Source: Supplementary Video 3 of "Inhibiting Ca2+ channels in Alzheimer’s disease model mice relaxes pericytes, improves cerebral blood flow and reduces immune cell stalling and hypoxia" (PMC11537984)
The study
The authors use in vivo two-photon imaging in mice, including an Alzheimer's disease model (APP NL-G-F knock-in), to study calcium in pericytes, the contractile cells on brain capillaries, and how it relates to capillary diameter and blood flow.

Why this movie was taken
It is a technical control for the calcium recordings. Pericytes in the barrel cortex of a living AD NG2-CreERT2-GCaMP5G mouse express the calcium indicator GCaMP5G (green). Left panel: excitation at 940 nm, the wavelength used for calcium imaging, where the signal is brighter when calcium rises. Right panel: excitation at 800 nm, the comparison wavelength. The panels look like the same field, but the paper does not say so explicitly, nor whether they were recorded one after the other. The paper measures pericyte somata and processes; neither is labelled in the frames. No drug is mentioned. Imaging was at 2 Hz; the printed clock ends at 59.5 s. Scale bar 5 µm. The movie opens with a text card.

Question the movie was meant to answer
How does the green signal behave over time at each excitation wavelength, and do the two differ?

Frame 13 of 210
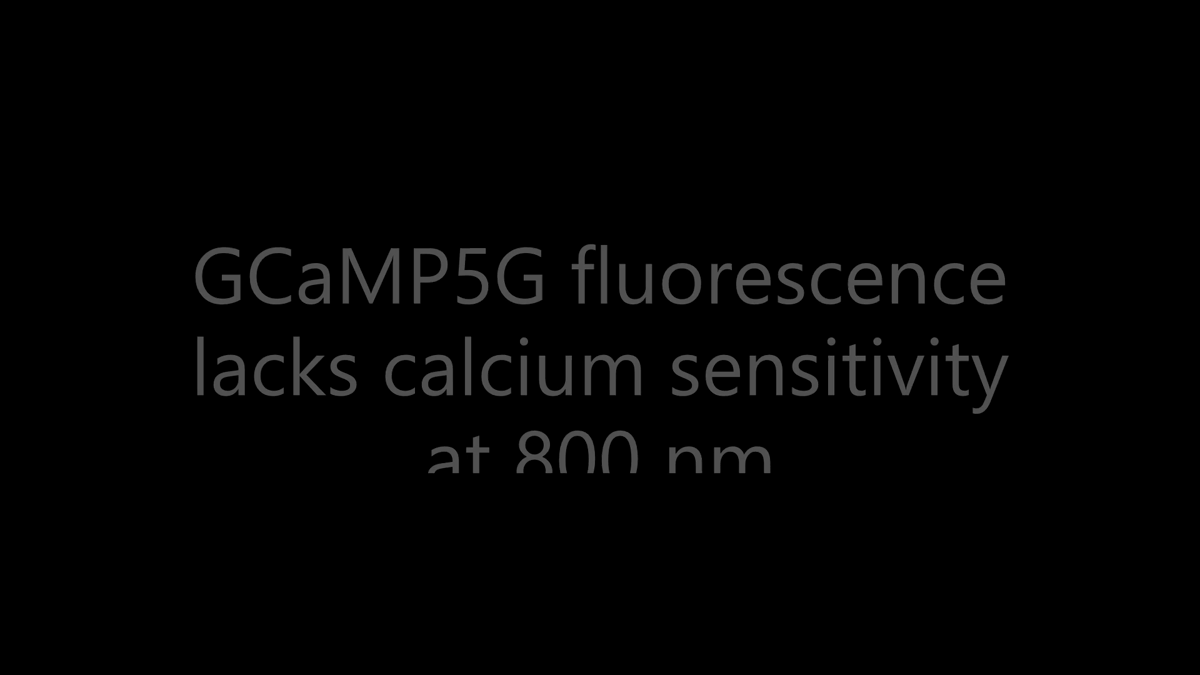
Pericytes sit on the outside of brain capillaries, each with a soma and thin processes along or around the endothelial tube. Calcium in them activates myosin through calmodulin and myosin light chain kinase, so the cell can tighten, narrow the capillary and help set local blood flow. The calcium source depends on position: in cortical slices, pericytes near the arteriole use voltage-gated channels, whereas those deeper in the capillary bed rely mainly on store release and store-operated Orai entry (PMC10164186). The branch order of the pericytes filmed here is not given.

These pericytes belong to the barrel cortex of a living Alzheimer's model mouse and express GCaMP5G. In the related GCaMP6m, calcium binding shifts the chromophore from a protonated form, best excited near 790 nm, to a deprotonated and far brighter one, best excited near 930 nm (PMC5300113). Brightness at 800 nm should therefore depend much less on calcium than at 940 nm.

The movie tests whether flickers at 940 nm are true calcium events. Tissue motion, focus drift or a change in indicator amount should alter the signal at both wavelengths, whereas calcium should alter mainly the 940 nm signal. If the two recordings were not simultaneous, individual events cannot be matched between them.

No cell is visible yet, so the pericytes' calcium state is unknown. This frame holds only the title card, which states the authors' conclusion that GCaMP5G lacks calcium sensitivity at 800 nm; the recordings still have to show it.

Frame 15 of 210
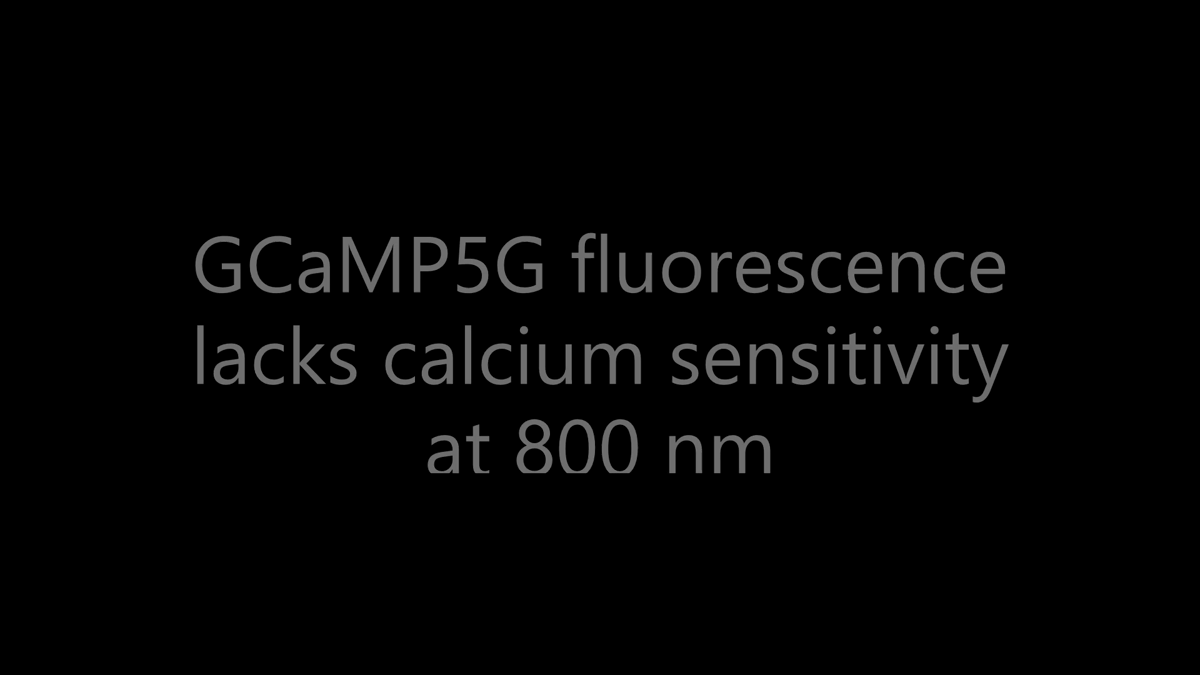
The pericytes are still out of view: only the title card fades in across this interval, so its brightening is an editing effect and says nothing about GCaMP5G or calcium. No biological time has been sampled, and the cells' resting calcium and activity remain unknown.

The card's claim does need a condition that the recordings must meet. A steady signal at 800 nm would support calcium insensitivity only if the same pericytes were active, as shown by fluctuations at 940 nm, and if the 800 nm signal were bright enough for similar changes to be seen. A quiet cell or a very dim recording would look equally flat.

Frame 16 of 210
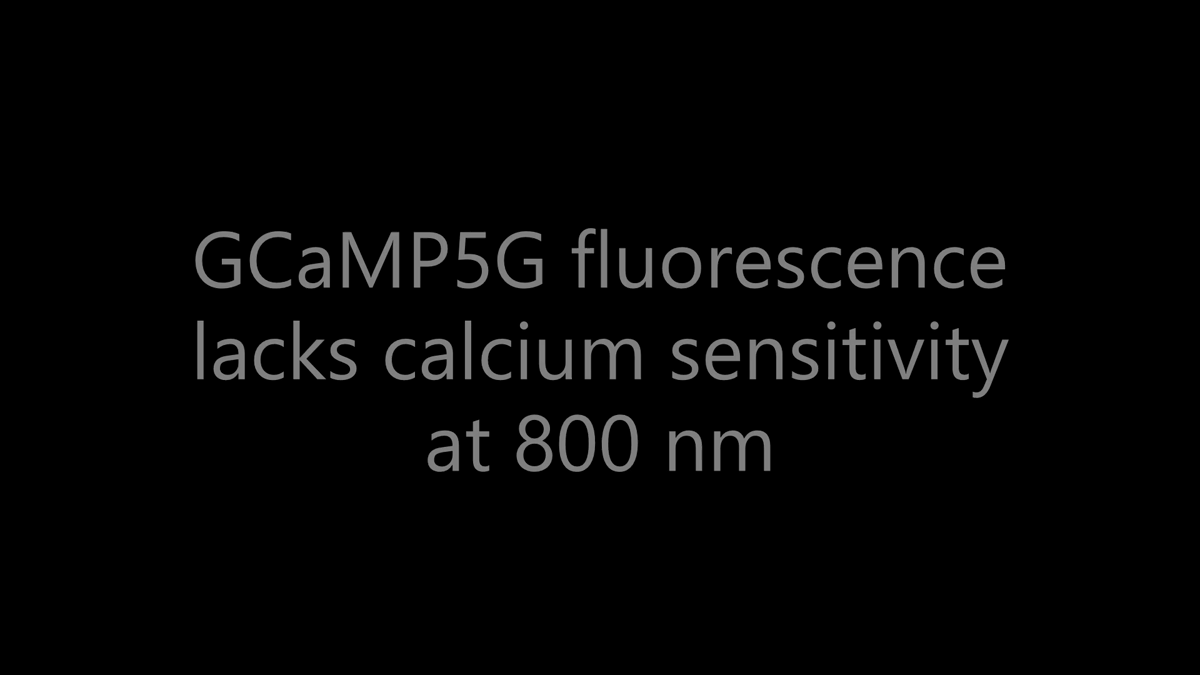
The pericytes have still not been shown: the title card is only partway through fading in over this interval. Their GCaMP5G signal, resting calcium and activity therefore remain unknown at both wavelengths, and the card's statement about 800 nm is still untested.

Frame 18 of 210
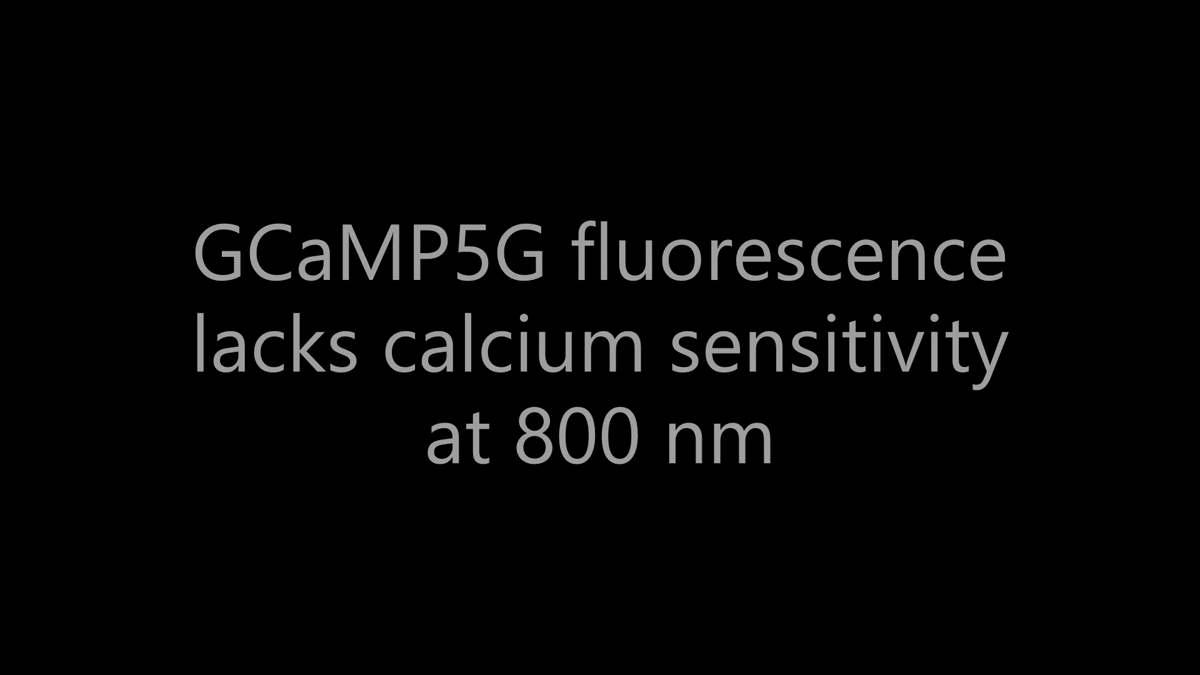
The pericytes are still not on view, so this interval adds nothing about their calcium or about how GCaMP5G responds at either wavelength. Only the title card changes, its lettering still brightening and drifting as part of the edit. No recording time has passed for the cells, and the statement about 800 nm remains the authors' conclusion, not yet something this movie has shown.

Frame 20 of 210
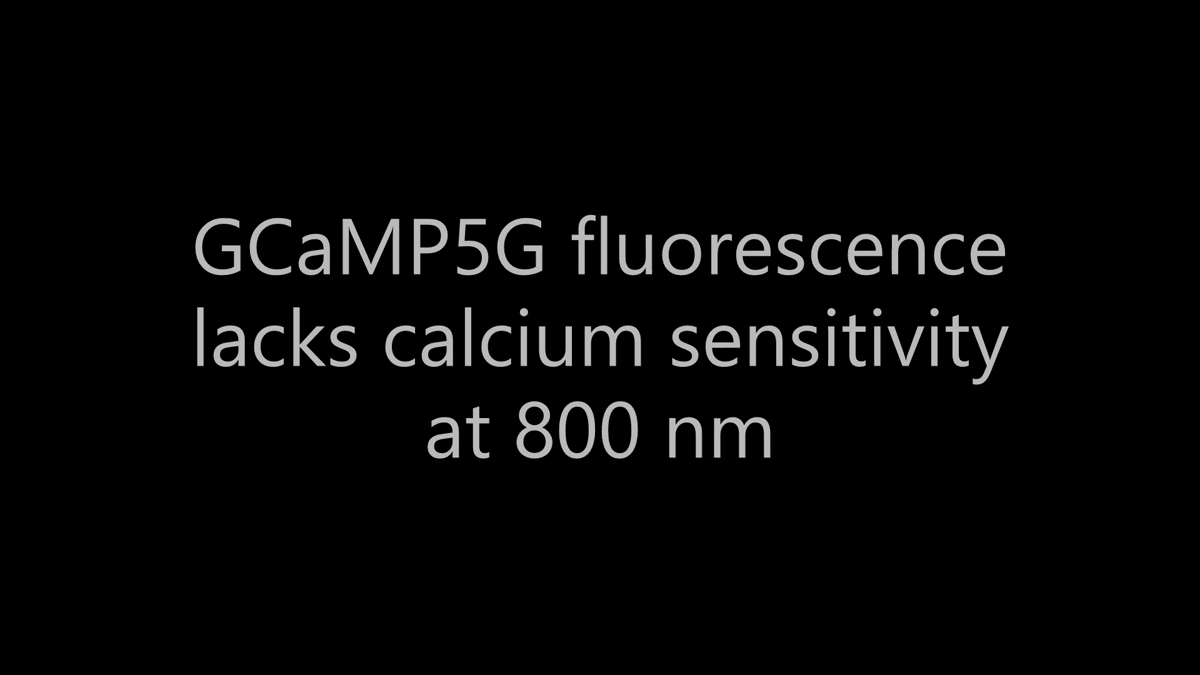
The pericytes remain out of view, so this interval gives no evidence about their calcium or about how GCaMP5G responds at 940 or 800 nm. Only the title card changes, its text continuing to brighten as part of the edit, and no recording time passes for the cells. Whether the 800 nm signal stays steady while the same pericytes are active still has to be judged from the recordings.

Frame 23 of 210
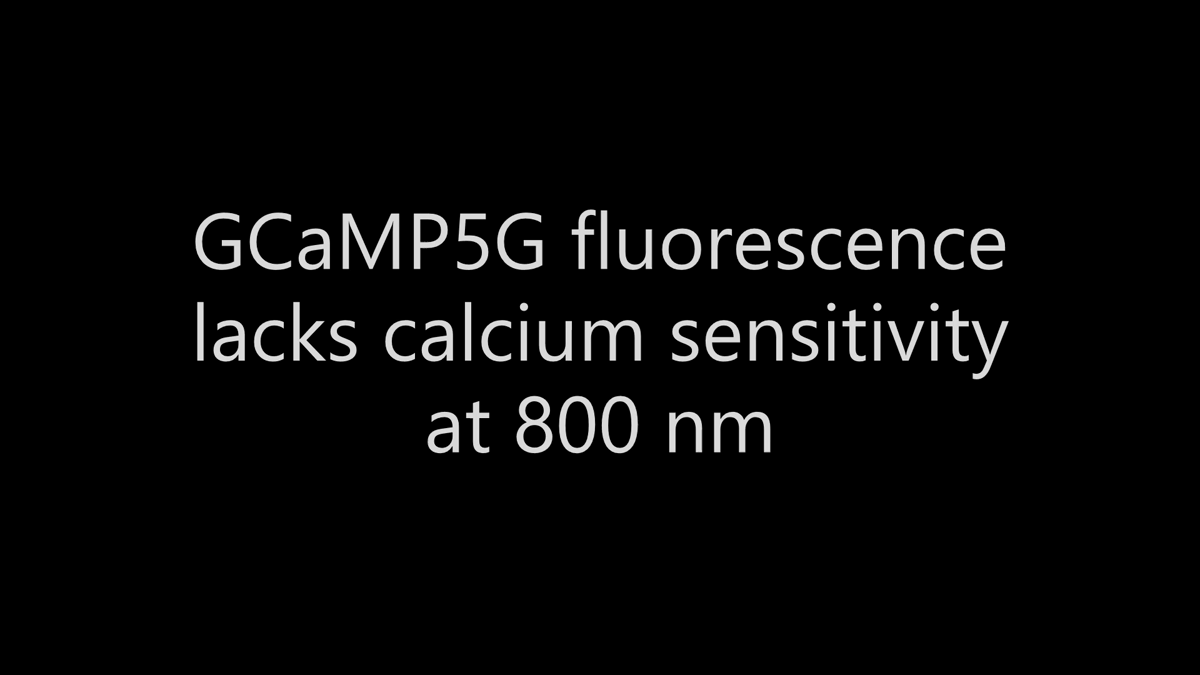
The pericytes have still not appeared, so their calcium and GCaMP5G's response at 940 and 800 nm remain unsampled. Only the title card's lettering keeps brightening and drifting, which belongs to the edit and not to any cell. The authors' claim about 800 nm therefore still awaits the recordings.

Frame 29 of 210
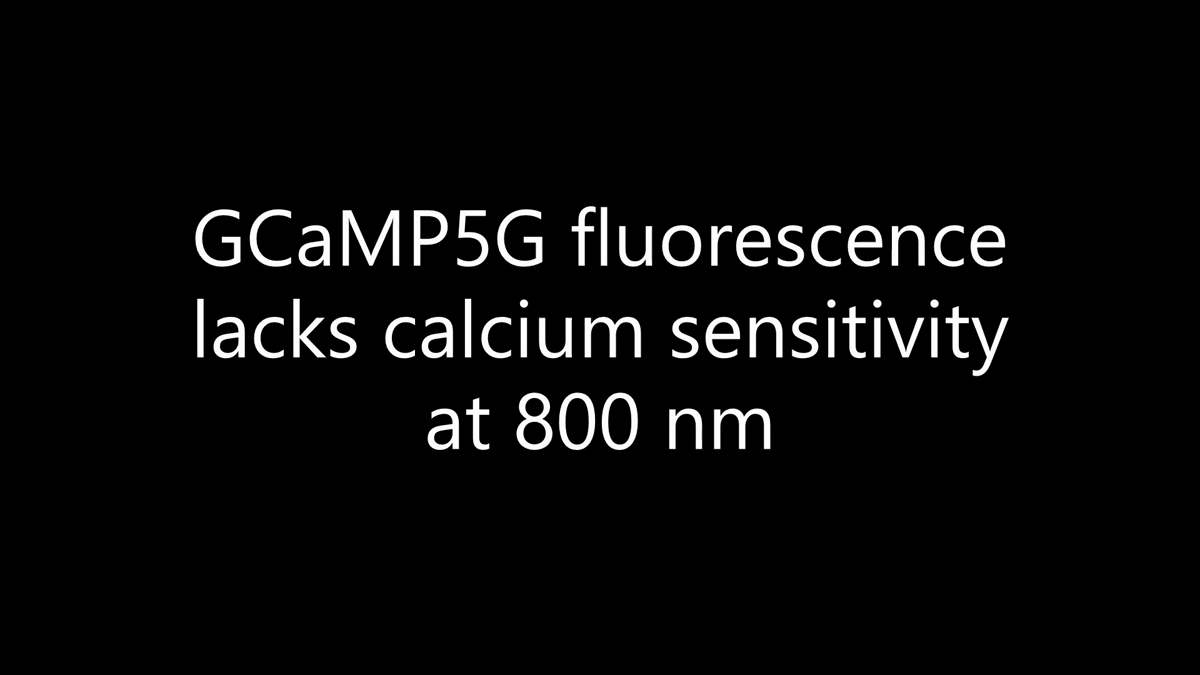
The pericytes are still out of view through this interval, so nothing is added about their calcium or about how GCaMP5G responds at 940 or 800 nm. Only the title card changes, its lettering brightening to near full white as part of the edit, and no recording time passes for the cells. The card's statement about 800 nm remains the authors' conclusion, to be judged once both recordings appear.

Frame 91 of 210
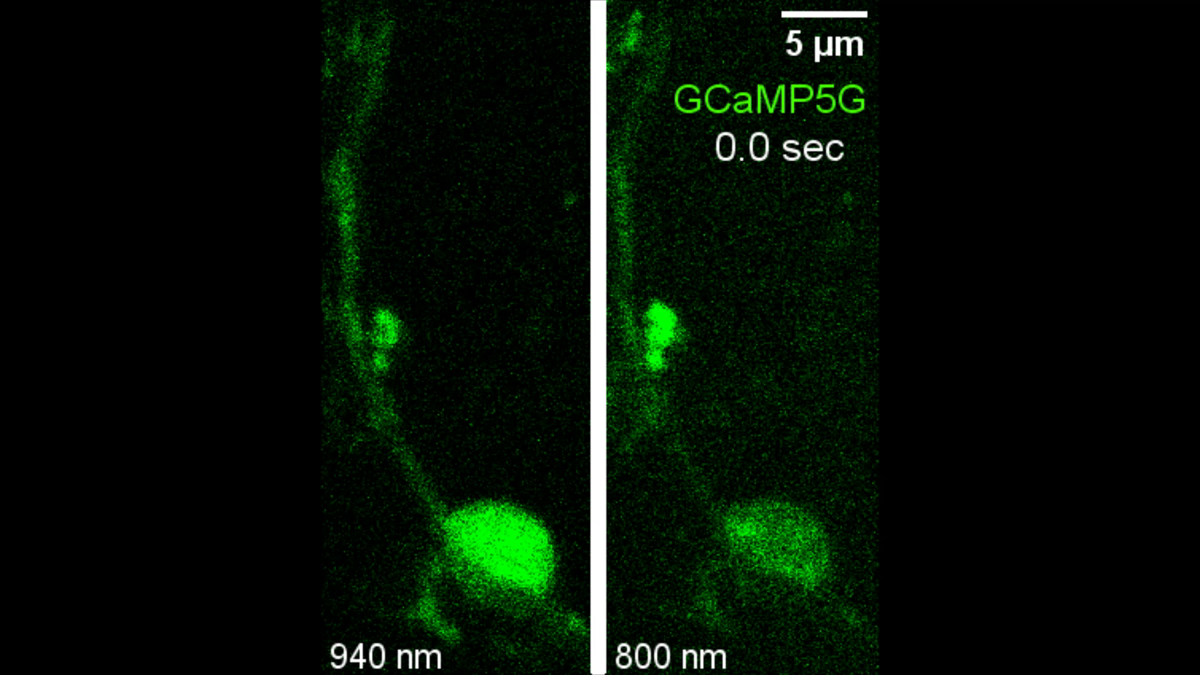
The pericyte is now in view at the start of recording: a soma about 6 µm across sends a long, thin process away, presumably along a capillary whose wall is unlabelled. The matching soma, process and small neighbouring bodies strongly suggest the same field at both wavelengths.

GCaMP5G makes the soma very bright at 940 nm but dim at 800 nm, while the process differs less. That could mean the soma holds more calcium than the process at 940 nm, but a slightly different focus or recording time could contribute. Laser power and display scaling are also unknown, so brightness alone does not give calcium levels.

The compact body beside the process does the reverse, shining more strongly at 800 nm. It is probably autofluorescent material such as lipofuscin, or indicator in an acidic compartment, rather than a calcium hotspot. The 800 nm recording therefore detects the cell, but one time point cannot show calcium sensitivity. The soma's near-saturation at 940 nm may also hide further rises.

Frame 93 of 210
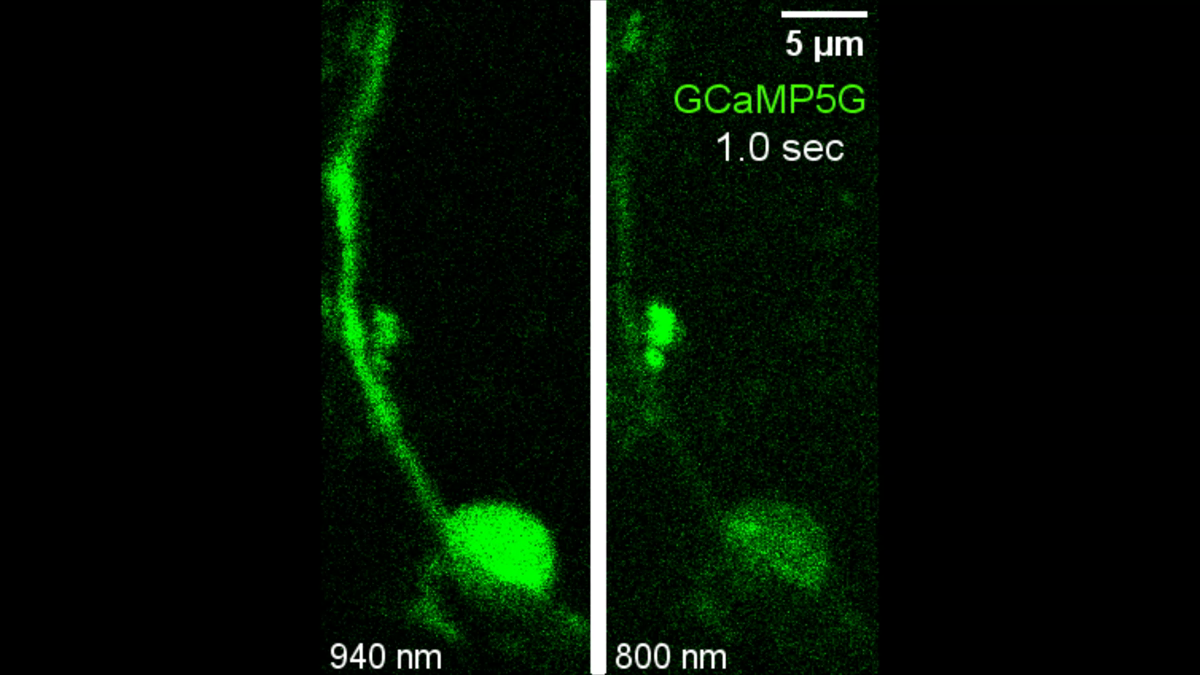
The pericyte is probably raising calcium along its long process: at 940 nm, GCaMP5G there brightens two- to threefold within 1 s. By 0.5 s the stretch nearer the soma has made over half its rise, the middle and the bend less than a third, and the far end none, lagging until 1.0 s. That grading could reflect a signal spreading outward at 30 µm/s or more, or several sites activating at slightly different times; two samples per second cannot separate these. Entry through membrane channels and release from stores are both possible sources.

The soma's unsaturated edge barely changes, so the soma has not clearly joined in. The neighbouring compact body stays constant, arguing against a general intensity increase or a focus shift.

At 800 nm no region brightens. The soma and process instead dim by roughly a tenth in this first second. This looks like the indicator settling or bleaching as illumination starts, and could also be read as a slight inverse response. It is early support for the control, limited by the dim process and uncertain timing between recordings.

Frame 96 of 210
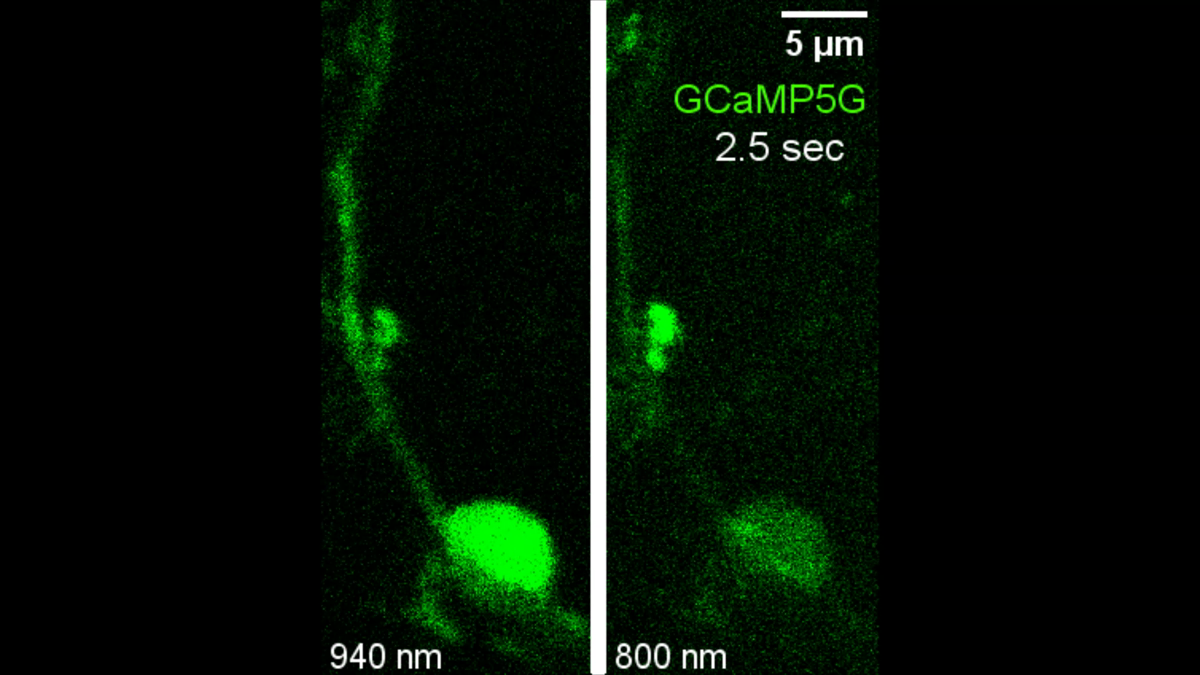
The pericyte is clearing calcium from its long process, ending the transient that rose in the first second. At 940 nm, GCaMP5G dims first in the stretch nearer the soma, already by 1.5 s, while the bend and far end fade last. By 2.5 s most of the process is much fainter, including the far end. The fall therefore runs in the same outward order as the rise. Pumps returning calcium to stores or exporting it across the membrane probably drive it, though the indicator's slow calcium release will stretch the apparent decay.

The soma goes the other way: its edge and centre brighten gradually over the same second, so somatic calcium starts to rise only as the process empties. A rise and fall within about 2.5 s in a process that holds its position, beside a compact body that stays constant, fits calcium better than bleaching, focus drift or a change in indicator amount. At 800 nm neither process nor soma shows a decline or rise of comparable size, which adds support for weak calcium sensitivity there.

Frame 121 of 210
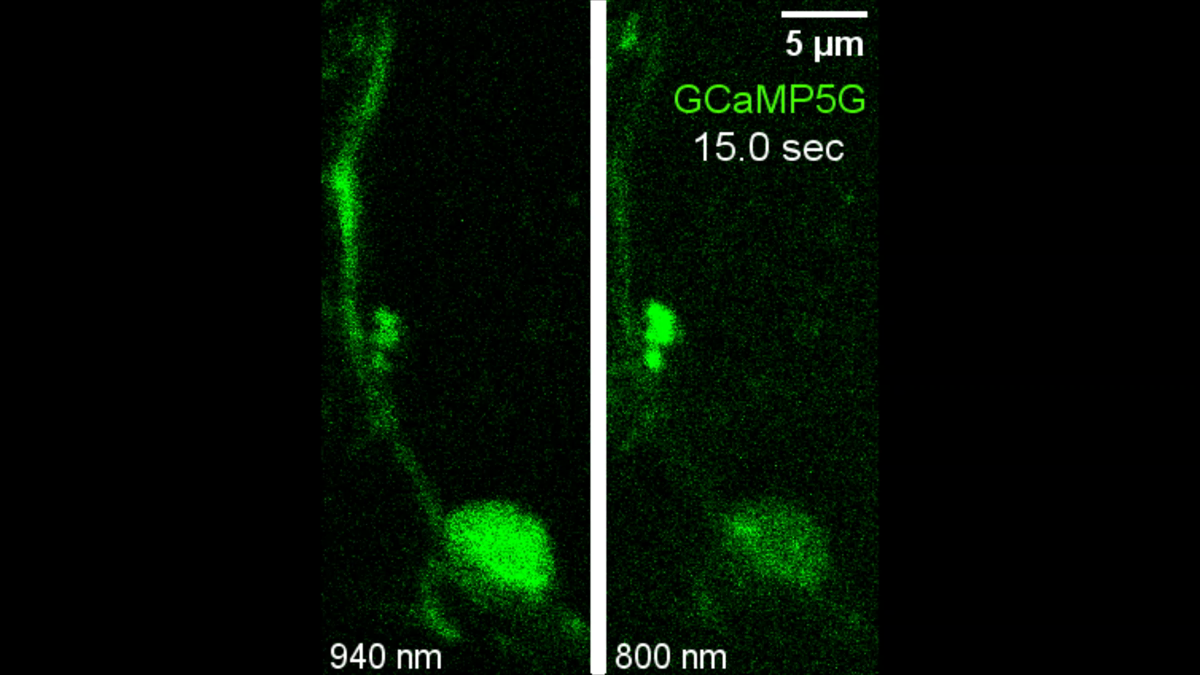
The pericyte's soma and process now raise calcium repeatedly and mostly separately. At 940 nm, GCaMP5G in the stretch next to the soma roughly doubles at 3.5 s, as the soma and a second process on its far side also brighten. The bend and the process beside the compact body then flash together at 5.5 s, the middle process flickers at 7.5 and 8.5 s, and a rise at the bend by 11.5 s is followed at 12.0 s beside the compact body and toward the soma. Each process flash fades within a second or two, as pumps probably overtake brief local release or entry.

The soma instead holds broad plateaus, near 3-5 s and 10-12 s. It then falls clearly by 15 s, its unsaturated edge losing nearly half its signal, just as the bend and far end flash again. Opposite changes within one cell argue against bleaching, focus drift or a laser power change and suggest local control. Capillary pericytes in healthy mouse cortex likewise show asynchronous signals in somata and process microdomains (PMC8294852).

At 800 nm the soma stays within a few per cent and no process flash appears.

